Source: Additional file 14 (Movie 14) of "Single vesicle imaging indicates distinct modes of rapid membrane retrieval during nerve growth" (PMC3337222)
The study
The authors briefly label the surface of single growth cones of cultured Xenopus laevis embryonic spinal neurons and use fast confocal imaging to study where and when membrane is taken up during axon growth.

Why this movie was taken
It follows compartments after labelling, in untreated growth cones. There are three series, each with an overview (left) and its boxed region enlarged (right). Top: FM 5-95, a lipophilic dye that labels the surface membrane and membrane continuous with or taken up from it; the box is on a vacuole in the central domain. Middle and bottom: Alexa-488 dextran, a fluid marker, puffed on from above and then washed off by a second pipette from the left; the boxes are on an elongated peripheral tubule (middle) and small vesicles (bottom). Grey level is dye fluorescence. Each series has its own clock (min:s, negative before the pulse), and they differ in length; the middle panel is blank by the last frame. A white outline drawn late in the bottom series is not explained. Scale bars 5 µm (left), 1 µm (right).

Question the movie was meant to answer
What happens to the labelled compartments in the boxed regions over time after the dye pulse?

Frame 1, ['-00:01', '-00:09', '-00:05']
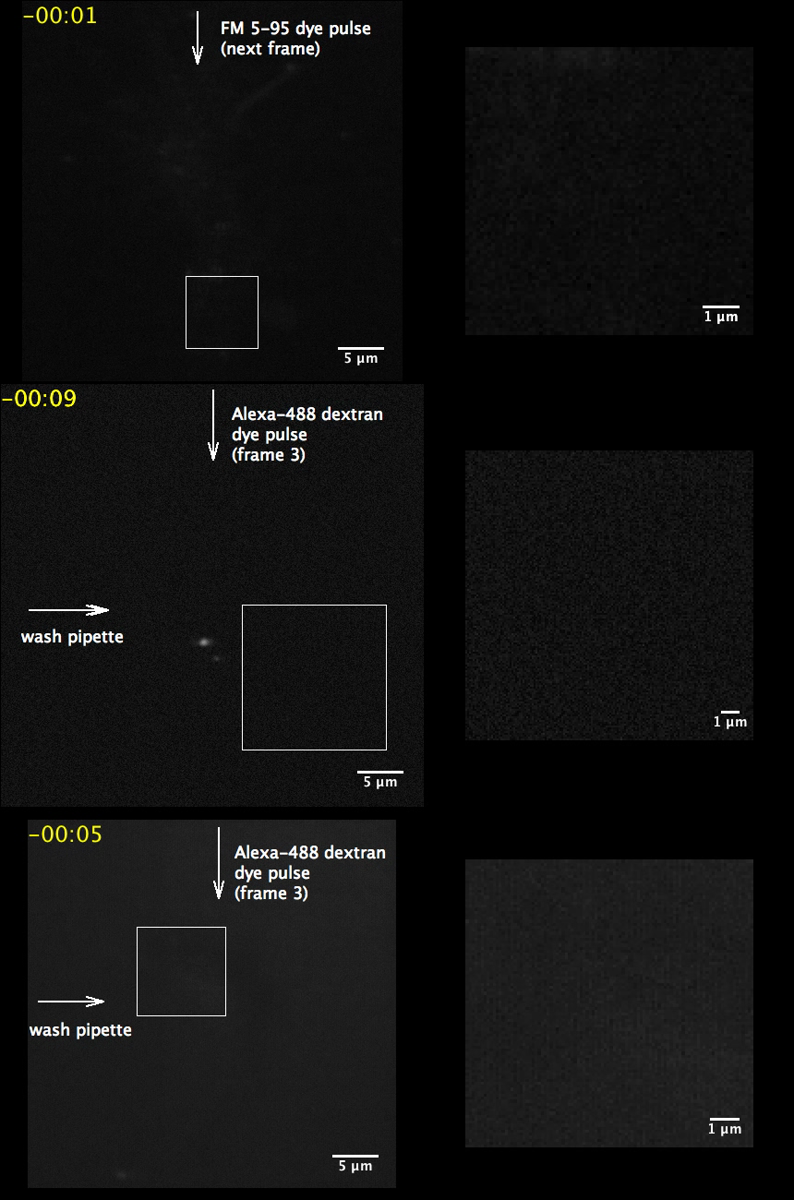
Each series follows the growth cone of a Xenopus embryonic spinal neuron, the motile tip of its axon. Microtubules deliver organelles into its central domain, and actin drives the thin peripheral lamellipodia and filopodia. Growth requires net addition of membrane by exocytosis, yet growth cones also take membrane back by endocytosis, through routes that in other work range from small vesicles to large, actin-dependent vacuoles. Where and how quickly this happens is what the pulses will test. FM 5-95 will insert into the outer leaflet of the plasma membrane and mark any compartment made from it or still joined to it. Dextran cannot cross membrane, so it will fill only spaces open to the medium; dextran that stays after the wash suggests a compartment that has sealed, or one whose opening is too narrow to rinse quickly.

All three growth cones are still essentially unlabelled. The boxed regions hold no distinct compartment, apart from a barely detectable glow in the FM box, on the side toward the growth cone. Label that appears later can therefore be tied to the pulse, although the compartments carrying it could have been there beforehand, unseen. The FM series shows only a faint trace of neurite or growth cone. Two puncta outside the dextran tubule box already glow, one bright and one weaker, probably autofluorescent organelles or dye left from earlier, and should not be counted as new uptake.

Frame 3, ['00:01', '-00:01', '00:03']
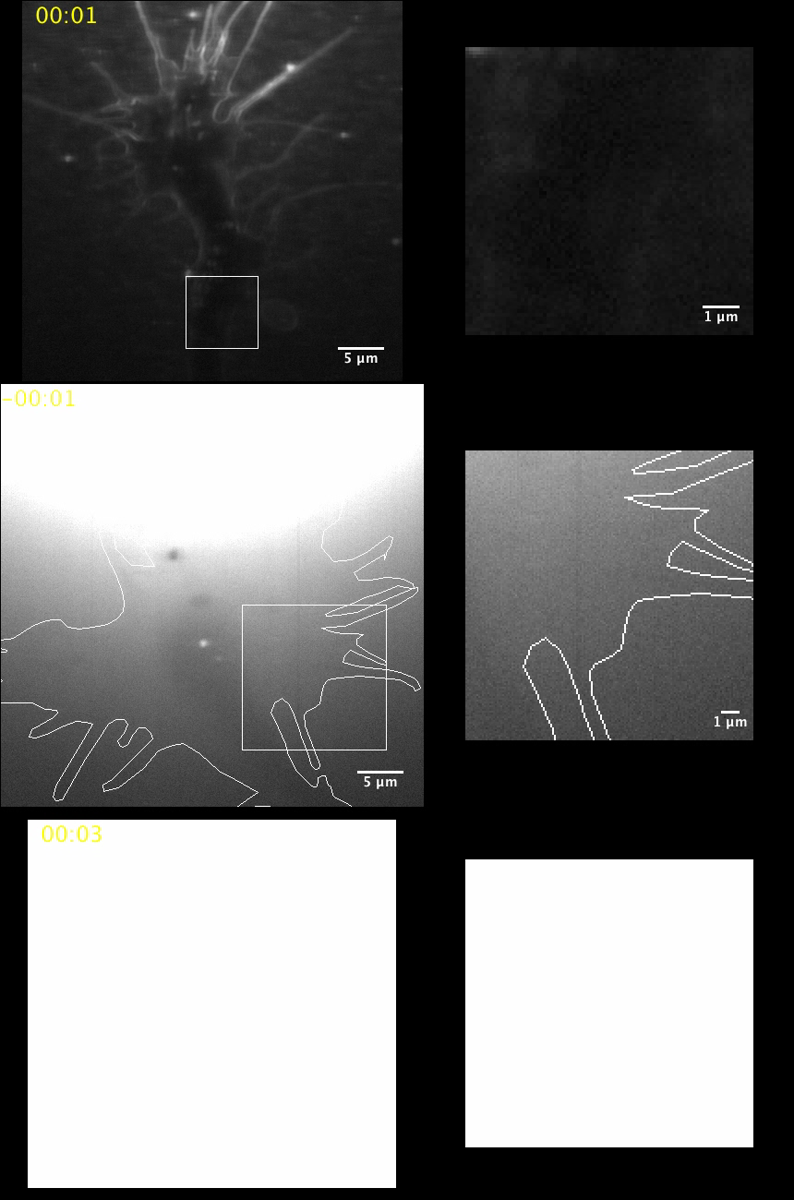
The FM 5-95 is partitioning into the plasma membrane of the first growth cone within about a second. Filopodia and cell edges nearest the pipette light up first and brightest, as expected because thin protrusions are nearly all surface membrane. The cytoplasm of the central domain and proximal neurite stays dark, so the dye has not crossed into it. In the boxed region the haze already contains faint outlines of rounded compartments, lit at the same time as nearby surface membrane but far more weakly than the front. Dye has therefore reached these membranes within about a second of arriving, which fits compartments already joined to the surface, though the signal is too weak to show their form.

In the tubule series, dextran is flooding over the growth cone, whose margin is presumably what the drawn outline traces. Dim shadows in its middle are probably thick central cytoplasm displacing the dextran, which fits an intact membrane. The two earlier puncta still glow in place, supporting their exclusion as new uptake. In the vesicle series, dextran saturates the detector and hides the cell. Neither dextran series can reveal internalized compartments until the medium is washed clear.

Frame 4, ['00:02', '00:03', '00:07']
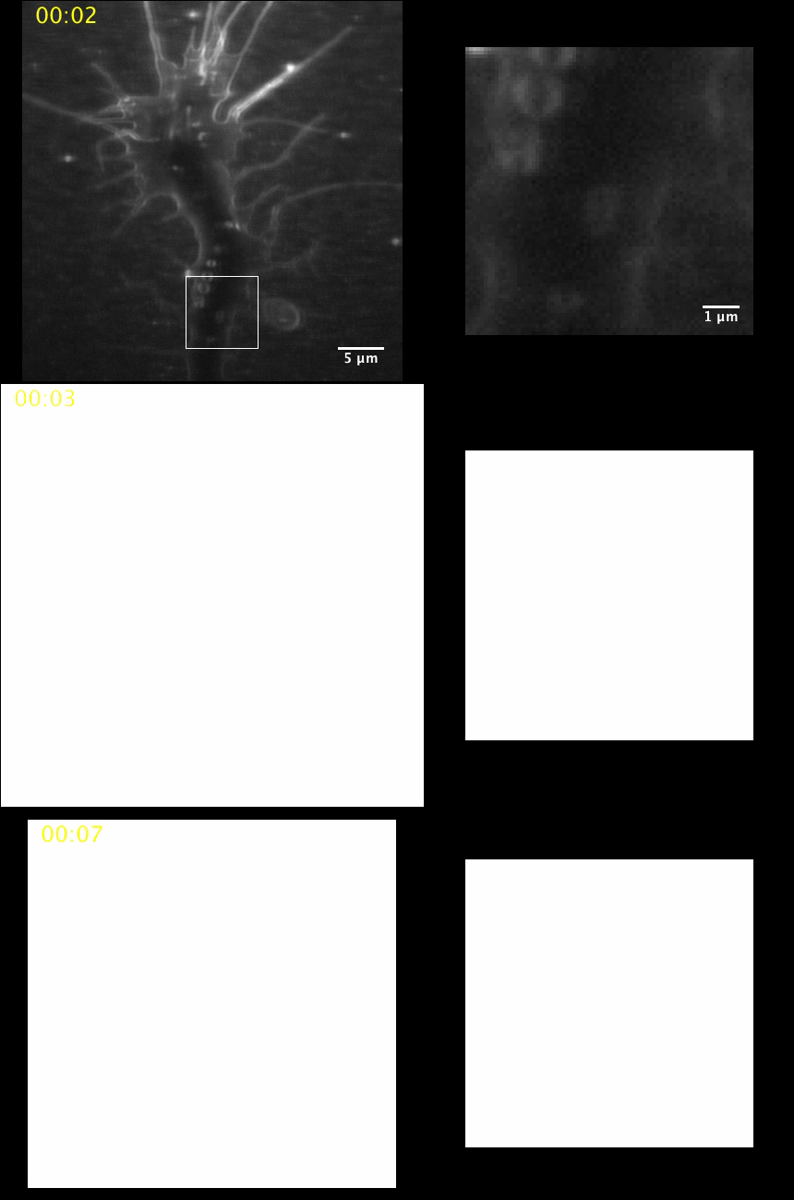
The first growth cone now has clear dye-lined, ring-shaped compartments in its central domain and at the start of the neurite, a second after their outlines were only just detectable. Each is roughly 1 µm across with a dim lumen, as expected of a vacuole whose limiting membrane carries FM 5-95, and far larger than a typical endocytic vesicle. The surrounding cytoplasm stays dark, so the dye is not simply leaking in.

Labelling this fast, in several compartments at once, suggests that many were already open to the surface as deep invaginations when the dye reached this region. Very rapid new uptake is also possible, and these frames do not show whether any has sealed. The neurite's margins brighten in the box at the same time, so dye delivery probably sets part of the timing.

Dextran now saturates both lower series, so these growth cones are bathed in marker but their uptake cannot yet be read.

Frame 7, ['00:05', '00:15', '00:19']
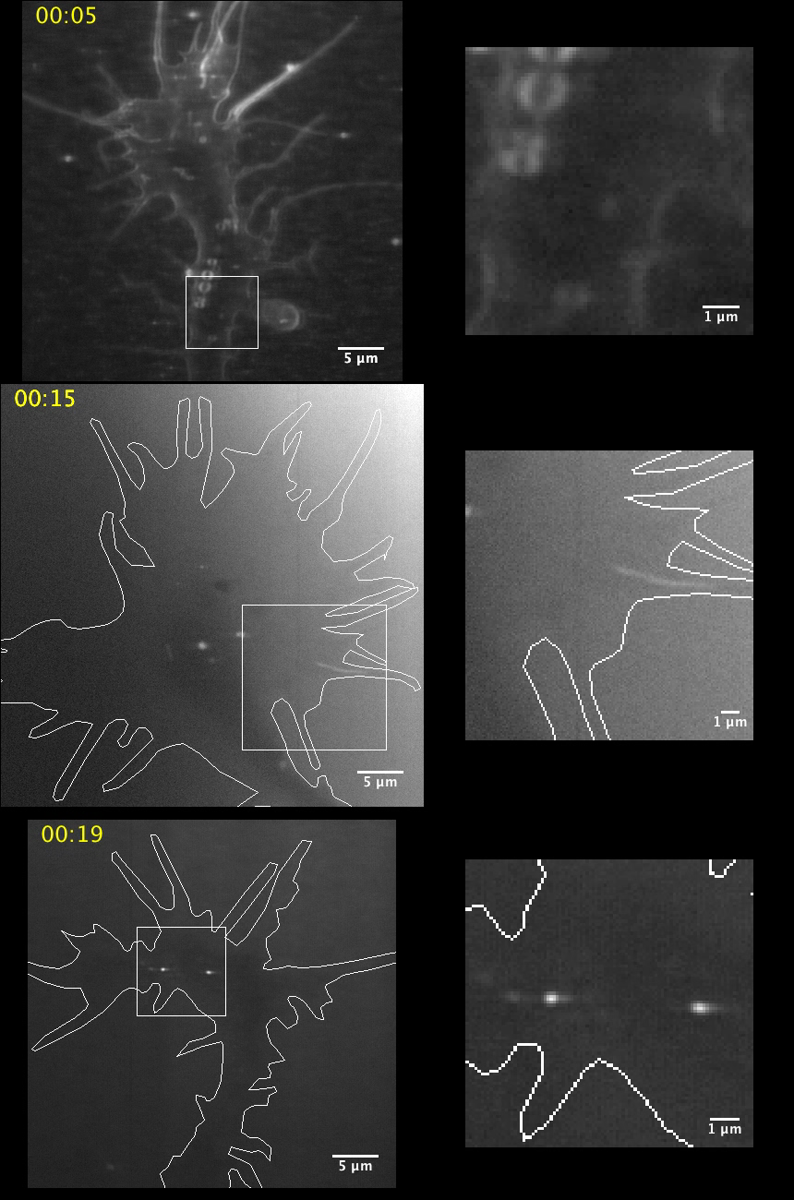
The washout exposes dextran-filled compartments in both lower growth cones and begins to separate those that keep their marker from those that do not. In the vesicle series, once the medium clears, a curved compartment glows beside two compact bright puncta, with two fainter puncta lying toward the lateral lobe. Four seconds later the curved compartment has lost almost all its signal, while the puncta stay almost in place. The puncta are probably sealed endocytic vesicles. The curved compartment may have been an invagination that rinsed out through an open neck, or may have fused back with the surface; leaving the focal plane cannot be excluded.

In the tubule series, a thin, gently curved tubule roughly 5 µm long runs inward from the base of a filopodium. It is brighter than the still-clearing medium, so it retains dextran, but closure is not yet proven. A short rod and a bright punctum near the central domain, absent before the pulse, have also taken up dextran, so this growth cone retrieves fluid by more than one kind of compartment.

In the first growth cone, the FM-lined vacuoles brighten by about a third, then stand out more sharply as the surface label starts to fall, without moving far. A fainter ring deeper in the box shrinks to a dim spot, perhaps by collapsing or leaving focus.

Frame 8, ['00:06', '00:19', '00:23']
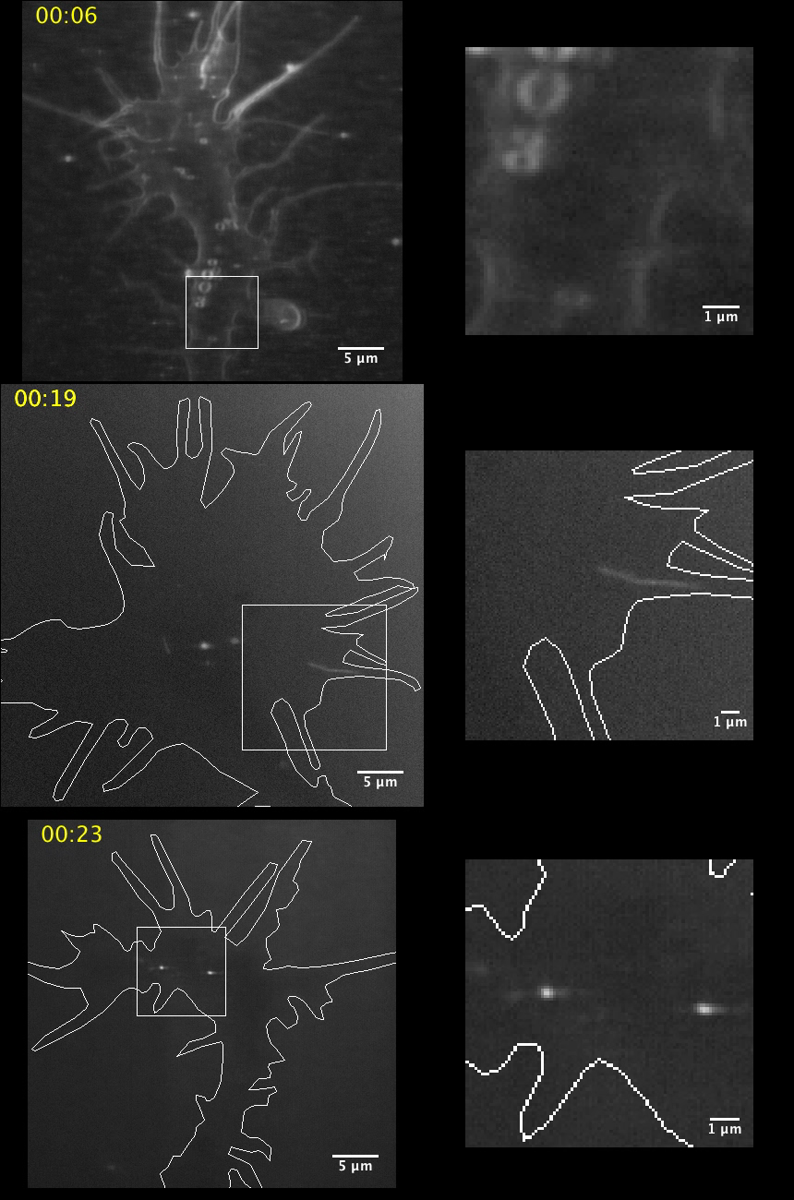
The peripheral tubule holds its dextran while the medium around it clears, so it has probably pinched off from the surface. Over four seconds the bath loses about half of its fluorescence, yet the tubule loses none of its own and so stands out more clearly; diffusion should empty a freely open tube of this length within a second or so. A constricted neck is still possible. The tubule's inner tip and its bend both lie about 1 µm nearer the central domain, so it seems to be travelling inward. Retrograde actin flow could carry it, but this is faster than such flow usually runs, so motor transport or a pull along its length may contribute.

The two compact puncta in the vesicle series keep their dextran and shift only a few tenths of a micrometre, in different directions, supporting sealed vesicles that are loosely confined.

In the FM-lined group, the larger ring holds its shape while the neighbouring paired rings become irregular within a second; their membrane is deformable, though a slight focus change could look similar. The deeper ring that had shrunk to a spot is no longer visible.

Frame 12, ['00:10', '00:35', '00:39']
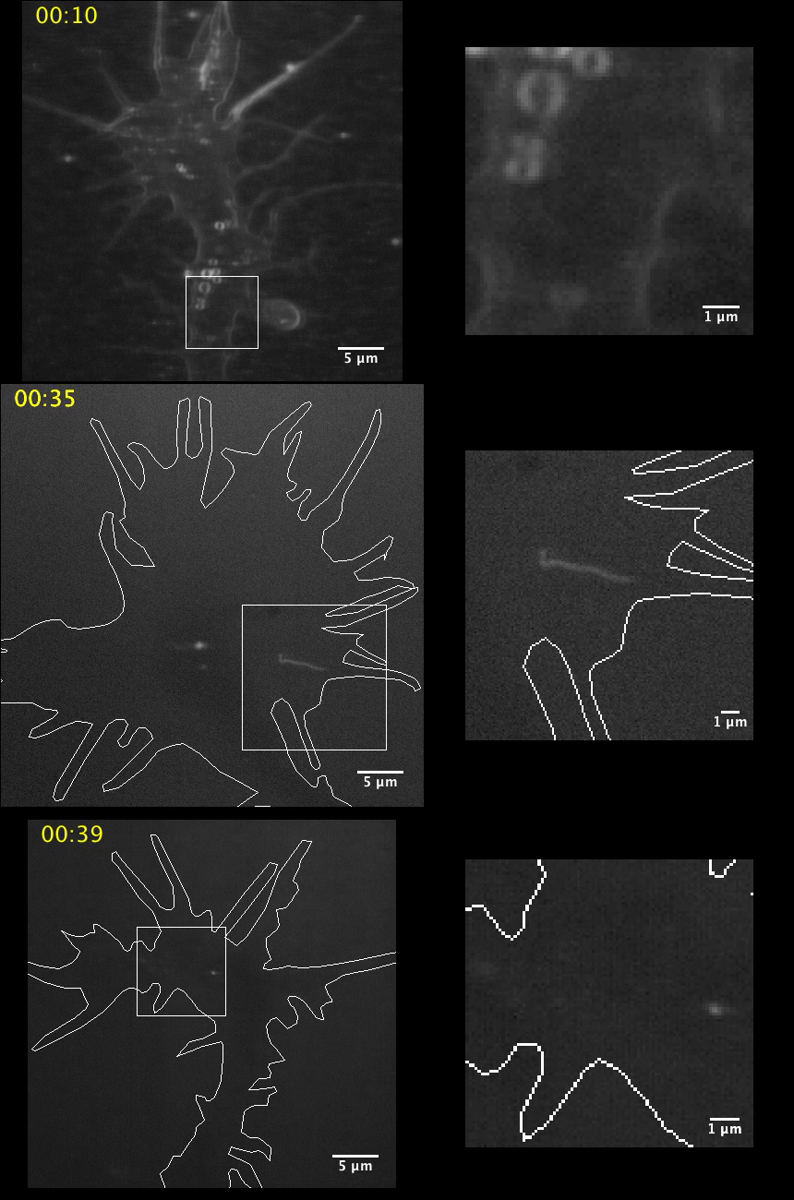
The dextran tubule has separated from the filopodium base and travels toward the central domain as one compartment. Over 16 seconds both ends move inward by about 3 µm, while it stays roughly 5 µm long and holds its dextran. The outer end is now clear of the margin, which strengthens the case that it has pinched off. Its pace of about 0.2 µm/s is two to three times the actin retrograde flow of 4.5–5 µm/min reported for other growth cones (PMC10875621, PMC6225807), so dynein pulling along microtubules is a plausible addition. The short hook at its leading end shows that the tubule is flexible. A dextran punctum near the central domain, outside the box, dims and is gone by 00:31, so retention differs between compartments of the same cell.

In the vesicle series, one bright punctum keeps its dextran until 00:31 and is gone by 00:35; the other persists but dims. Fusion with the surface could release the marker, but loss of focus is equally possible. Acidification is unlikely, because Alexa-488 is largely pH-insensitive.

The large FM-lined vacuole keeps its size and position while surface membrane on many filopodia fades. Dye is probably washing from exposed membrane but staying on vacuoles that have closed or rinse slowly.

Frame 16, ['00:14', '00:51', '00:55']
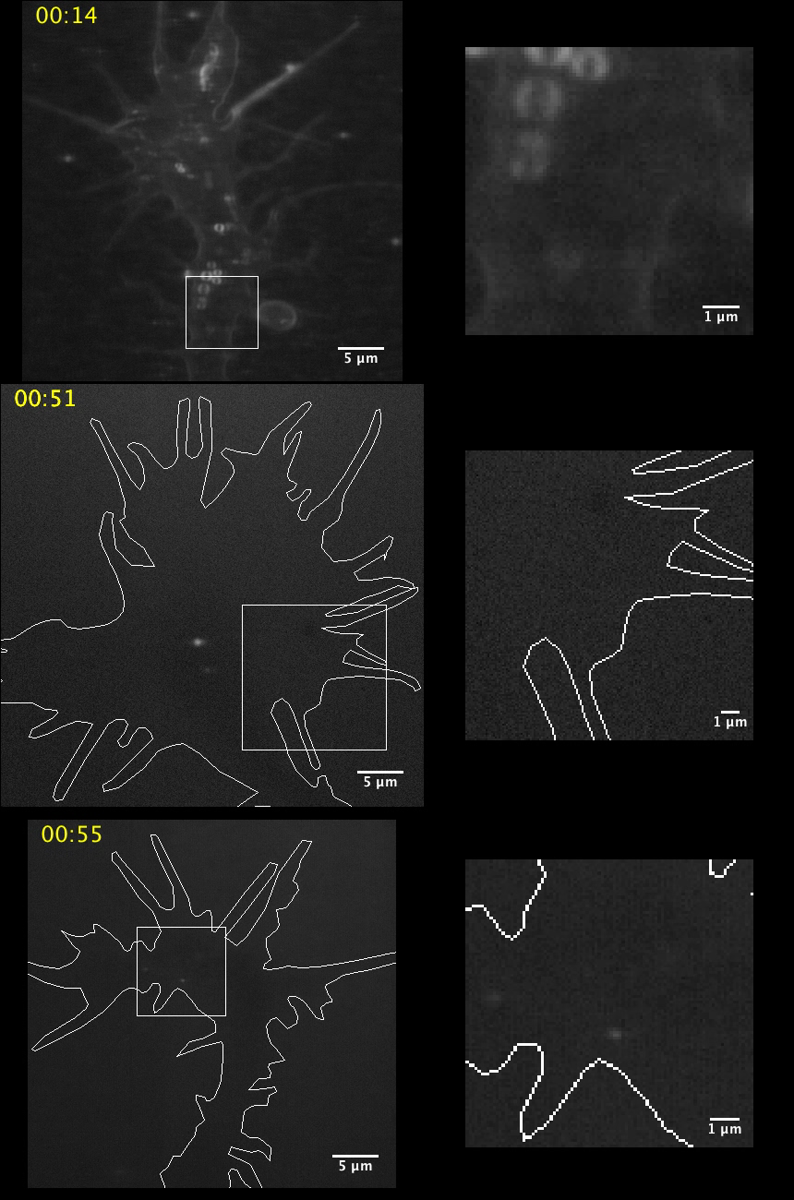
The dextran tubule keeps its marker to 00:47, then loses it from its whole length within four seconds. Before that, it moves inward by only about 1 µm in 12 seconds. This is half the earlier pace or less and close to typical retrograde flow, so fast motor transport is less needed for this stretch. Its hook opens and the tubule becomes wavy, consistent with uneven forces along a flexible membrane. Its signal shows no decline up to 00:47, which argues against gradual bleaching, and the central puncta stay sharp at 00:51, which argues against a field-wide focus shift. Fusion with the surface could empty the lumen this quickly; local movement out of focus or rupture is also possible.

In the vesicle series, the remaining bright punctum has all but gone by 00:43. A fainter one, probably the one that lay beside the other bright punctum after the wash, then leaves its site and runs about 3 µm from the lateral lobe toward the growth cone's centre between 00:43 and 00:55. Its fastest four-second step averages nearly 0.5 µm/s, well above retrograde flow and within reach of a motor, though the gaps make its identity uncertain.

The FM-lined vacuoles persist nearly in place but dim as surface label fades further, so retention alone does not prove closure. A smaller dye-bearing doublet in the neck moves about 1 µm toward the growth cone by 00:14, so not every labelled compartment there is anchored.

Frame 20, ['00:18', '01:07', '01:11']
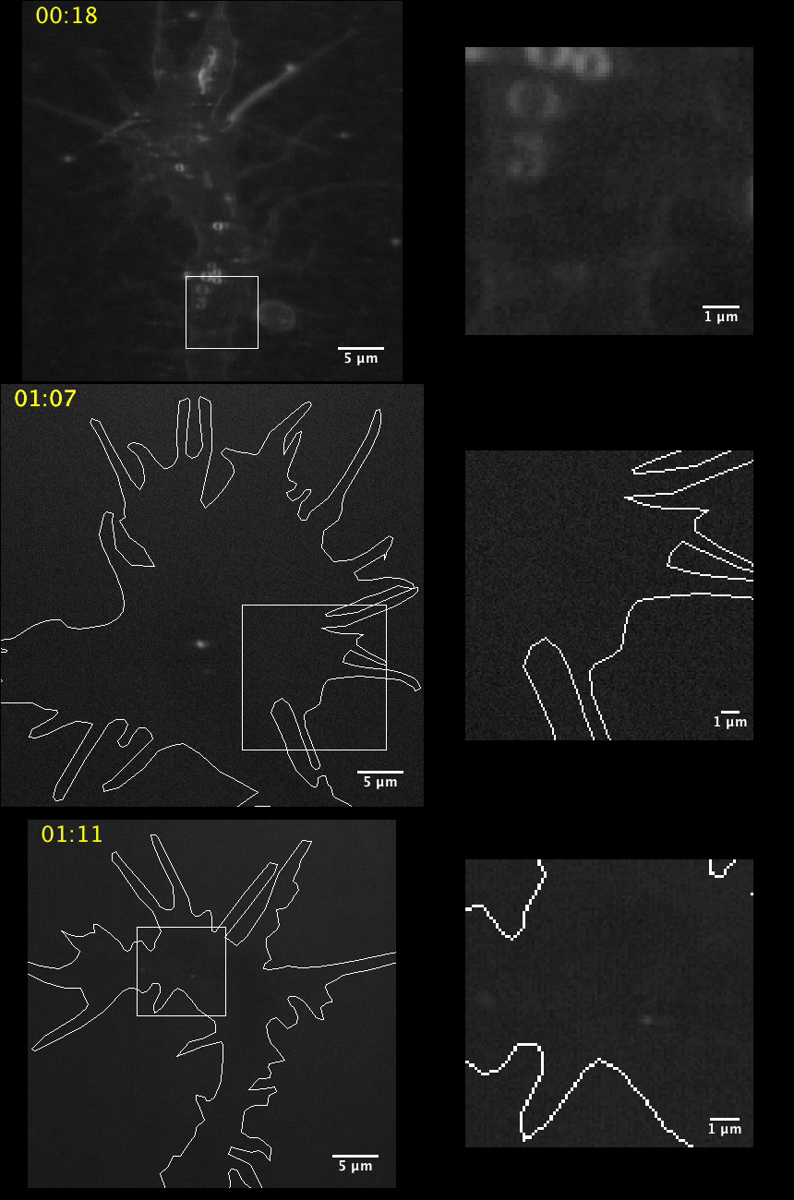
The small dextran vesicle in the bottom series is still mobile but does not move steadily inward. If it is the same punctum throughout, it drifts less than 1 µm toward the lateral lobe until 01:03, reverses, and moves nearly 2 µm toward the growth cone's centre by 01:11. Retrograde flow alone would not explain this reversal; switching between opposing motors is plausible, though loosely confined diffusion could contribute. A fainter punctum in the lobe barely moves, so the vesicles do not share one bulk flow.

The tubule's marker does not return over 16 s, making a brief focal excursion less likely and fitting lasting loss of the lumen contents, though fusion remains unproven. The central puncta that glowed before the pulse persist throughout, so the field as a whole stays in focus.

The FM-lined vacuoles stay in place as open-centred rings while dimming slowly, with no sign of rapid collapse or clearance.

